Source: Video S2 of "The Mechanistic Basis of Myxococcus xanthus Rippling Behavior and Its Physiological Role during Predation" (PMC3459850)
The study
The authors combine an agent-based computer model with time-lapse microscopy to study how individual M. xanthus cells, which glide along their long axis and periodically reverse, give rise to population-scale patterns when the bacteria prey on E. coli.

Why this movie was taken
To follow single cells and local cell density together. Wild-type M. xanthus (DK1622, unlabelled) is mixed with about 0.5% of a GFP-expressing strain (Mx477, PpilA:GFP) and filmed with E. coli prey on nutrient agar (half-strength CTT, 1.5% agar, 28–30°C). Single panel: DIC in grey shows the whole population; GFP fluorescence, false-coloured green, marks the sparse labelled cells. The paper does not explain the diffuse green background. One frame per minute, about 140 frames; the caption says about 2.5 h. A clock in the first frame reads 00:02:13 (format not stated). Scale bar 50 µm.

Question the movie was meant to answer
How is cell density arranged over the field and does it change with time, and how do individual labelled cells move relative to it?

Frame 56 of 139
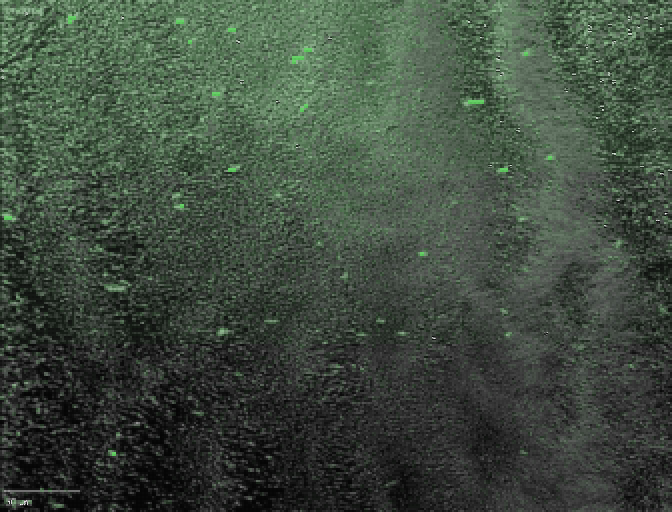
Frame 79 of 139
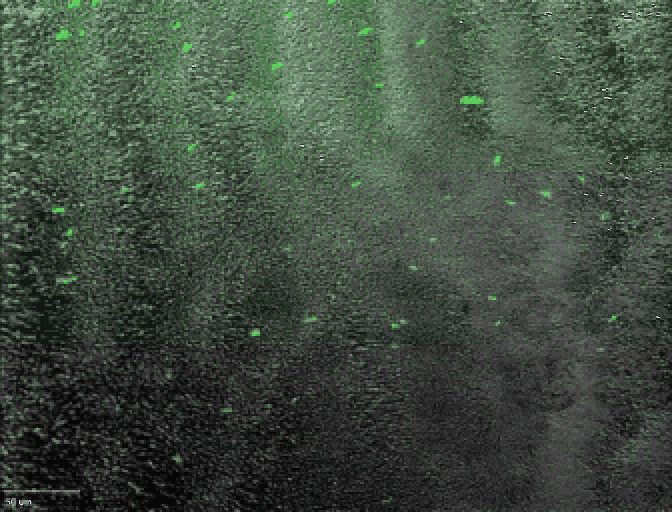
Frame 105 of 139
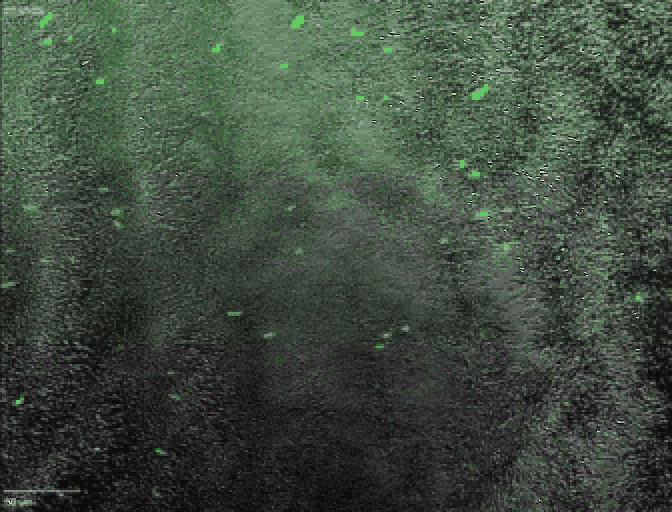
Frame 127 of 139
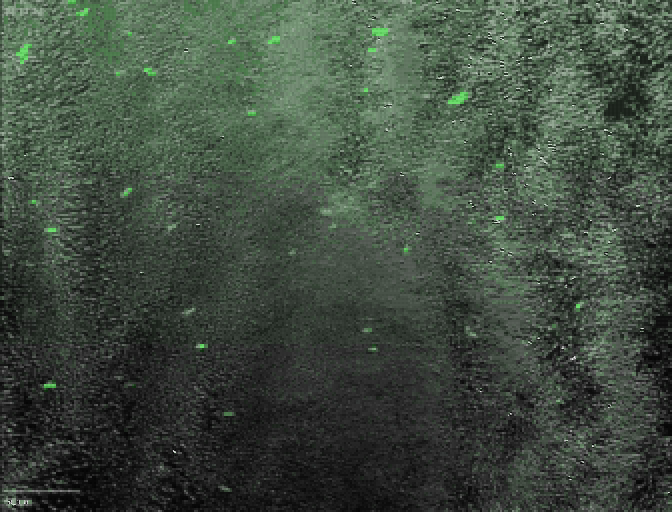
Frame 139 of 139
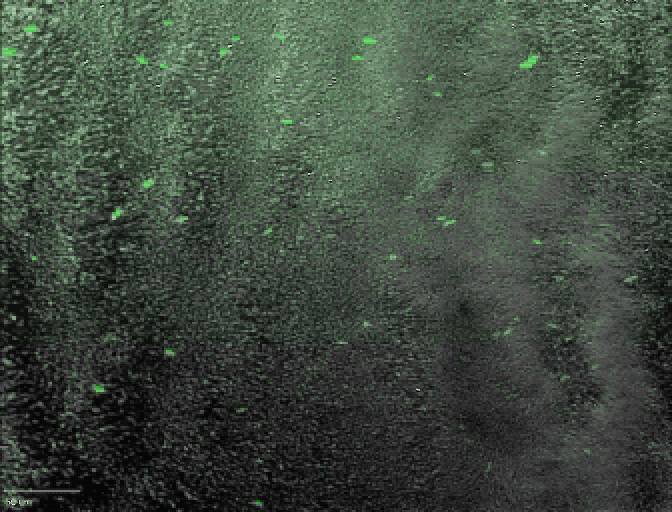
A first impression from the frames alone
Scattered labelled cells repeatedly fall into one line parallel to the crests, including cells arriving from opposite directions. Seen: around frame 95 the labelled cells here are spread over roughly 100 µm along the gliding axis. By frame 103 about five, including the brightest cell, lie within several µm of one axial position, in a column about 100 µm long across the axis at a dark/pale band boundary. They spread again by frame 111, and smaller line-ups appear near frames 115 and 131, when the bands are sharp again. Into the frame 103 column the brightest cell travels outward while a close pair travels inward. The brightest cell then turns, but the pair appears to continue inward. Inference: this may be a crest collision seen with single cells, in which members of both crests meet and some turn while others pass through. The notes describe synchronised turning but not this spatial focusing. There are few cells, and I picked the example by eye.

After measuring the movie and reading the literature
Glowing cells line up where ripples collide
Five glowing Myxococcus cells do fall into one line at frame 103, but only about two such lines occur in the whole film and this one appears just after a cut; cells turning back where two density waves meet is already reported in the source paper.

What counts against the finding comes first. Only 2 of 139 frames hold five labelled spots in one narrow column, against 0.33 expected by chance with a range of 0-2. Frame 103 was picked by eye, so chance is not excluded for it. Axial spread has no minimum at frame 103. Close pairs favour the dark wave phase only modestly, 73% against 66% of all positions. In the example, only one of five cells arrives from the opposite side, by 6.5 px in a single step.

The line itself is real: five spots within about 6 µm along the gliding axis and about 106 µm across it. How it forms needs correcting. At all six twenty-frame joins the texture correlation collapses, and wave phase implies about two to three missing minutes, modulo the period. One cut falls between frames 100 and 101, just before the line. In the uncut stretch the close pair does not continue inward: it drifts outward and turns back, the brightest cell turning a frame later. The cell near y 211 is ambiguous, and no cell is shown passing.

Myxococcus ripples are opposing bands of aligned cells that largely reflect off each other. The part of the reading that stands is general. Of 276 automatically found reversals, 215 sit at the dark phase of the wave pattern: 107 of 144 in one direction and 108 of 132 in the other, with none of 1000 track-wise shifts matching either. The offset used was chosen from the same data; without it the figure is 64% against 49.8 ± 2.9%. Reversal-triggered averages give a clear checkerboard. Turning is far from universal: 152 of 309 scored passages at dark nodes turn and 157 continue, against 85 turns of 253 at bright nodes.

Seen are positions, turns and wave phase. Untested are that the dark node is the density peak, since DIC polarity is ambiguous, and that contact causes the turning. The claim covers labelled cells in this one movie; 0 of 3 other movies opened have any.

The source paper already reports labelled cells reversing where crests collide, 75% of reversals in collisions, and wave-hopping exceptions; Fig 2E plots it and Fig S7 draws it from simulation. A later review describes the same reflection. Figs 1 and 4 and Tables S2 and S3 add no line-up. What is left is one snapshot of a published behaviour, and a practical warning: tracks in this file should not be joined across frames 20, 40, 60, 80, 100 and 120.

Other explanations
1. Chance line-up of about 30 sparse cells, picked by eye: not excluded for frame 103 (2 frames against 0.33, range 0-2); does not explain the reversal locking. About 15% for this frame.
2. Cut at frames 100/101 as sole cause: the cut is real, but the line persists through uncut frames 101-103. About 2%.
3. An internal clock synchronising cells without contact: predicts shared timing. Locking of both directions to one kind of node fits collision better, but no mechanism was tested and a clock entrained by the waves is not excluded. About 3%.
4. The named pair passing through (wave-hopping): rejected, it turns at 103-104. Passing in general is common here (157 of 309) and is reported by the authors.

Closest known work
Nearest: PMC3459850 (source; opened). Same: labelled cells reversing at crest collisions, with some passing. Differs: no snapshot of a line-up. Left as new: only one by-eye snapshot of five spots.
PMC4880591 (opened at passages): colliding waves penetrate by one cell length and cells then reverse; no labelled-cell line-up.
PMC8468851 (opened at passages): ripples in phase contrast and fluorescence; phase-contrast intensity is a poor density guide; no collision tracking in the passages read.
PMC8570273: seen in search only, not opened.

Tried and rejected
Track-based line-up count (needs tracks of 7 frames; misses a cell at frame 103), replaced by raw detections. Cell-versus-DIC occupancy as a density readout: the label brightens its own pixel (spike at zero lag) and contrast drifts. Linking across the cuts: dropped, all reversals are from within-segment tracks. Clock reading after frame 1: compression. My first report said members clearly turned from both sides at frame 103; unsmoothed positions reduce that to one weak cell.

